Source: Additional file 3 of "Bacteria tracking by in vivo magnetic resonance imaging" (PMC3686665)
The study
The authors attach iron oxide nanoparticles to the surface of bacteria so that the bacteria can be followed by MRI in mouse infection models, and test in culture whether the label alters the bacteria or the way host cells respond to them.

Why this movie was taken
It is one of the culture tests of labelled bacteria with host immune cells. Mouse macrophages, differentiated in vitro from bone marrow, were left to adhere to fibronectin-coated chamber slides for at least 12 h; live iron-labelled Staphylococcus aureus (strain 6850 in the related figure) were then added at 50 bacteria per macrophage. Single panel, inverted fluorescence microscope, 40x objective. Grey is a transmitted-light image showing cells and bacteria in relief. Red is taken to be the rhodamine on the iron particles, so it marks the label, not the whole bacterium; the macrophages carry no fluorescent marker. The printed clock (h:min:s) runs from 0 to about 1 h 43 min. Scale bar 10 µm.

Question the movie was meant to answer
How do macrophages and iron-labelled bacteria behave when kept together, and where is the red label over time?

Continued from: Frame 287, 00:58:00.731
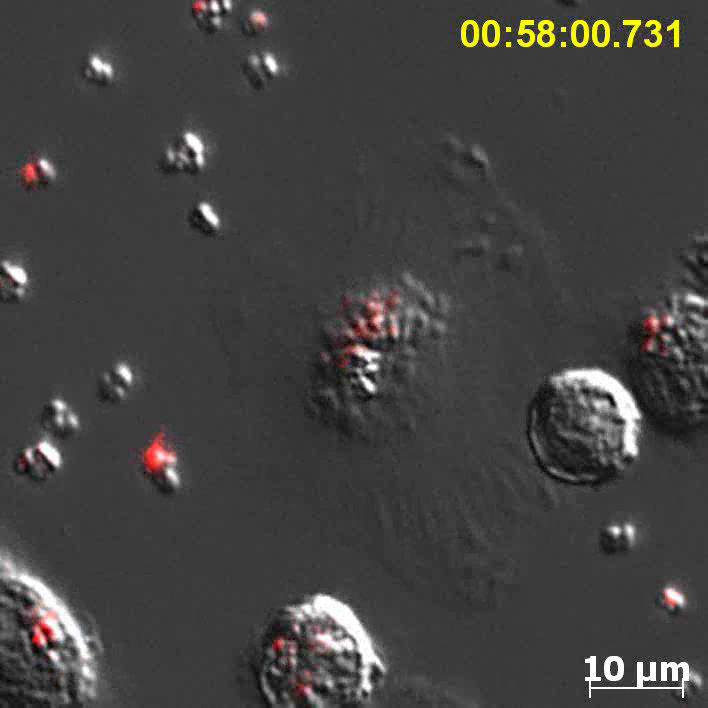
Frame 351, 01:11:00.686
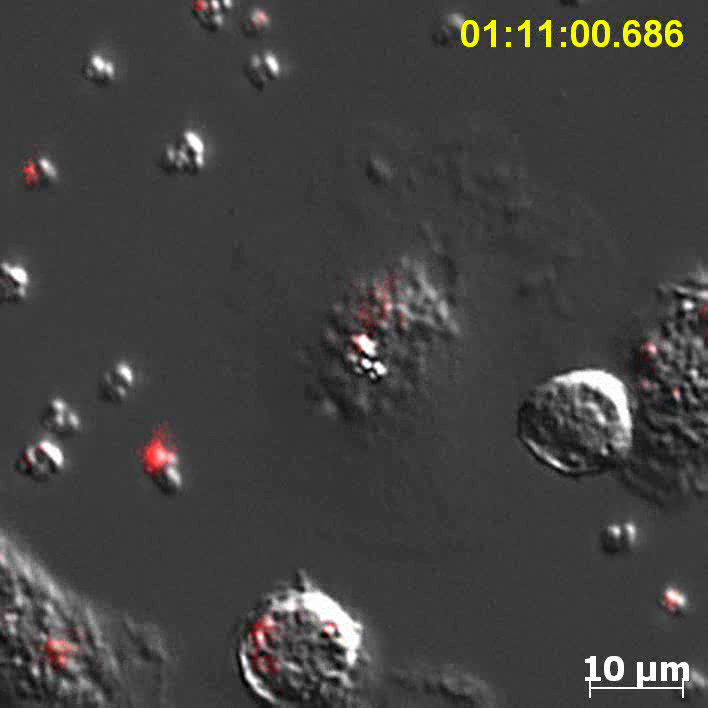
The spread macrophage keeps exploring but secures no clear new catch, so target-searching and productive capture remain separate. Its smooth lamella gives way at 62 min to folds on the side facing the free labelled cluster. Tall ruffles there at 64 min mostly collapse by 66, and activity returns to the opposite margin by 68, probably as Rac-driven actin assembly switches sides. That labelled cluster stays put nearby. An unlabelled pair, apparently the earlier failed encounter, shifts about 18 µm over the lamella between 64 and 66 min, more like fluid drift than actin transport. By 71 min its fate is unclear. Crisp cocci persist beside the central label, which suggests incomplete enclosure.

The lower-left macrophage flattens from 60–64 min and later extends a folded lamella while keeping its label deep inside. The granular neighbour respreads around its rounded partner, and its label separates into scattered spots, so the patch I suggested was phagosome clustering was temporary. The neighbour below retains its label, rearranged toward one side.

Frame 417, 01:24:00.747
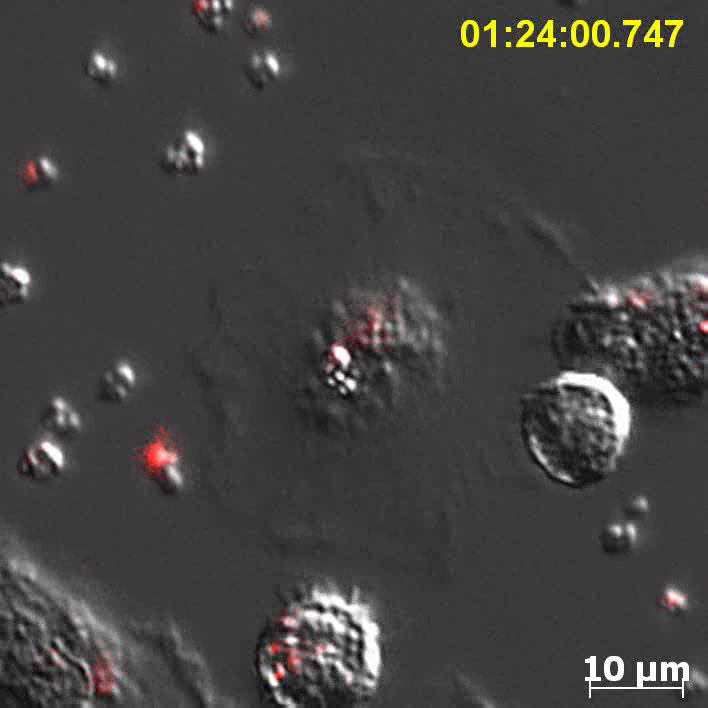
The spread macrophage's protrusive activity travels around its edge, again without a new catch. Folds on the side facing the granular neighbour at 73 min give way to a ridged lamella toward the neighbour below by 75. Activity then passes to the cluster-facing side by 79–82, where tall folds come within about 2–3 µm of the free labelled cluster and collapse by 84. Travelling Rac–Arp2/3 actin activity would fit, though separate bursts could look similar. The cocci beside the central label shift only about 3 µm, roughly with the cell centre, and stay crisp. More look separate by 84 min, but rotation explains this as well as division.

The granular macrophage withdraws by 77 min, then extends about 8 µm past its rounded partner and meets the spread cell's margin, carrying its label. The neighbour below spreads and rounds again, its label breaking into scattered spots. In the lower-left macrophage, most label moves some 6 µm as the thick body shifts the same way, ending only 1–2 µm nearer its margin, so cell reshaping probably moves the label more than directed transport does.

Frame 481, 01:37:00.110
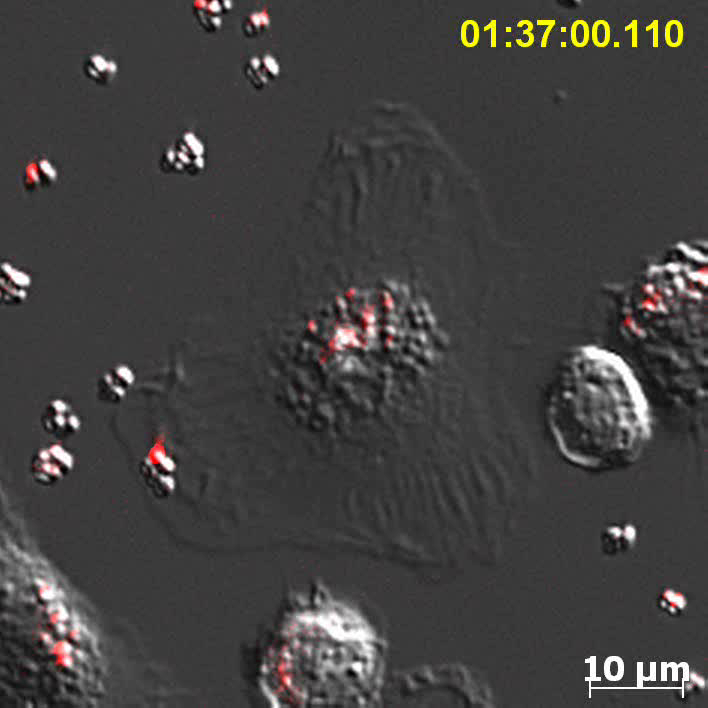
The spread macrophage finally reaches the free labelled cluster it had stopped short of. Folds gather on that side by 88–90 min, its margin probably meets the cluster by 93–94, and a tall fold stands beside it at 96; at 97 min the lamella is seen extending past it, and a ruffle touches a nearby unlabelled pair. The thin edge was out of focus until then, so contact could be somewhat earlier. Actin-driven spreading probably brings the cell to the bacteria, because the cluster has barely moved. This is contact, without demonstrated uptake. The cell now has two broad lobes, with radial ridges that suggest tension or actin bundles.

Focus drops toward the substrate by 97 min: free bacteria sharpen while the crisp central cocci fade, so those cocci lie higher, in or on the thick cell body. I therefore gave their crispness too much weight as a sign of exposure. Label now resolves into discrete spots among the granules, supporting a vesicular location. Even in focus, untouched free groups show only about a third to a half of their label signal at 24 min, so label fades without any macrophage, through bleaching, shedding or weaker detection.

The granular neighbour retracts from the spread cell by 86 min, keeping its label. The neighbour below and the lower-left macrophage also reshape with label inside their outlines; the rounded partner still shows none.

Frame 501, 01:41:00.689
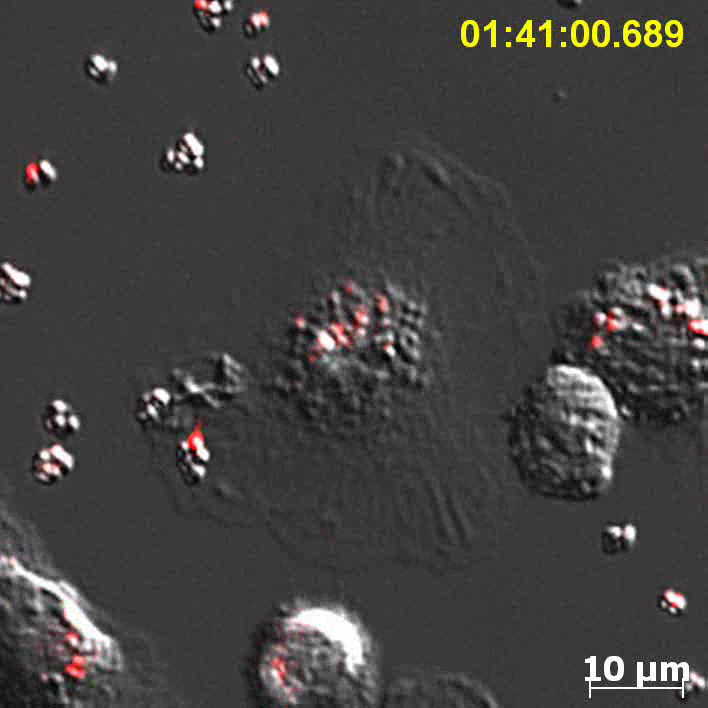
The spread macrophage has now caught the labelled cluster and the unlabelled pair it had only touched before. The cluster travels about 4 µm inward while free groups a few micrometres away stay put, so drift is unlikely. The pair stays still until 99 min, then moves nearly 4 µm within a minute as tall, angular folds rise between it and the cluster. By 101 min these folds have crumpled into a small knot farther inward, and the margin behind has withdrawn. Receptor attachment, retrograde actin flow and edge retraction probably act together. The cocci remain distinct, so a closed phagosome is not shown; carrying iron label has not prevented capture.

The cell's upper lobe shortens and leans toward the granular neighbour, while the ridges opposite merge into fewer bundles, perhaps as tension is redistributed. The granular neighbour ruffles and extends about 7 µm with its label, and the rounded partner shifts about 4 µm, still unlabelled. In the lower-left macrophage and the neighbour below, label stays inside their outlines as they reshape.

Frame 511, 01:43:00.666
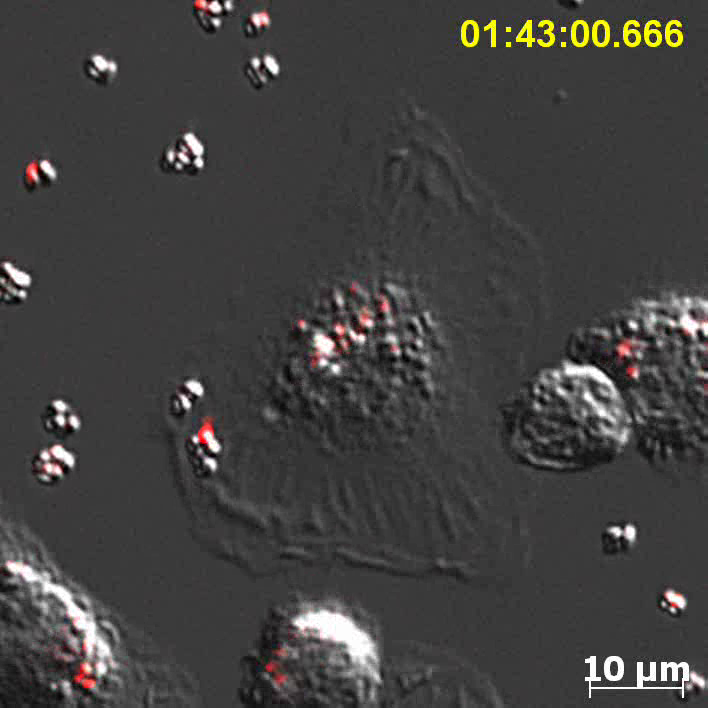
The spread macrophage keeps hauling in its newest catch while spreading elsewhere. The folds beside the unlabelled pair are gone by 102 min without enclosing it, yet the pair moves about 4 µm inward, mostly in the last minute. The labelled cluster moves less than 2 µm, and free groups stay put. Surface transport on retrograde actin flow fits best; the crisp cocci give no evidence of closed phagosomes.

Toward the neighbour below, its lamella advances roughly 5 µm, then raises a long fold parallel to its edge by 103 min. The radial ridges behind it multiply, probably bundled actin or tension folds. The upper lobe narrows to a point.

The rounded partner rounds up, then broadens, still unlabelled. The granular neighbour shifts about 4 µm with its label.

By the end, several macrophages hold label among their granules while many bacteria remain free. Labelled bacteria were thus captured, but the movie cannot show whether they were killed or whether the label stayed attached to them.

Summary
Macrophages search by extending and folding actin-driven lamellae, then carry attached bacteria inward for engulfment. At the start, the central macrophage is widely spread and the labelled cluster lies outside it. Label probably enters the lower-left macrophage by 10–12 min and the neighbour below by 20–21 min. The granular neighbour gives the clearest capture, growing around a cluster at 40–41 min and then carrying its label away.

The spread macrophage draws two large clusters toward its centre between 22 and 38 min, joined by labelled bacteria that settled beside them at 29–30 min. Their cocci blur there by 41 min, so much of this catch is probably enclosed, although focus and cell thickness limit that judgement. From about 45 to 84 min it repolarises and ruffles repeatedly without a clear new catch, its folds coming within 2–3 µm of another labelled cluster. It reaches that cluster at about 93–97 min and moves it inward with an unlabelled pair by 101–103 min, without demonstrated enclosure. Some ruffles leave round vesicles, probably macropinosomes, so ruffling does not always mean bacterial capture.

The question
The movie answers the question partly. It clearly shows macrophages remaining motile while contacting, moving and probably engulfing labelled bacteria. Label begins outside the spread cell (0 min), appears among granules of the lower-left cell (10–16 min), enters the granular neighbour's outline (40–41 min), and forms discrete spots in several cells at 103 min. Some label also remains on free bacteria.

A single focal plane cannot prove enclosure. Label marks bacteria incompletely, and its brightness is not steady: it jumps two- to fourfold across the field at 12 min as detection changes, weak label fades everywhere by about 24 min, and free groups no cell touches end with a third to a half of their 24-min signal. Fading over a cell is therefore no evidence of processing. The movie cannot establish whether internal label remains bound to bacteria or whether bacteria survive; in other work macrophages kill many ingested S. aureus but not all (PMC4778410). Without unlabelled cultures, it cannot show that labelling leaves capture unchanged.

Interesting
1. Bacteria ride several micrometres across the lamella while nearby free groups stay put (16–21 and 99–103 min), at about 1–4 µm/min. Beads on fibroblast lamellipodia ride retrograde actin flow at about 3 µm/min (PMC5299216), so the same flow may deliver bacteria to engulfment sites near the cell body. Directed transport is well supported; the mechanism is less certain. Image LifeAct with an outside-only bacterial stain, then inhibit Arp2/3 or myosin II.

2. Free bacteria show no obvious multiplication: a four-coccus group looks similar at 16 and 103 min, and a larger group at 38 and 103 min. Growth lag, medium, temperature or labelling could explain this. I am fairly sure there is no large increase here, but unsure of the cause. Compare growth of labelled and unlabelled bacteria in the same medium.

3. The rounded partner never shows label, while its granular neighbour gains several spots. Fewer encounters, low phagocytic activity or poor health could explain this. One cell makes any interpretation tentative. Measure uptake per contact with viability and receptor stains across many cells.

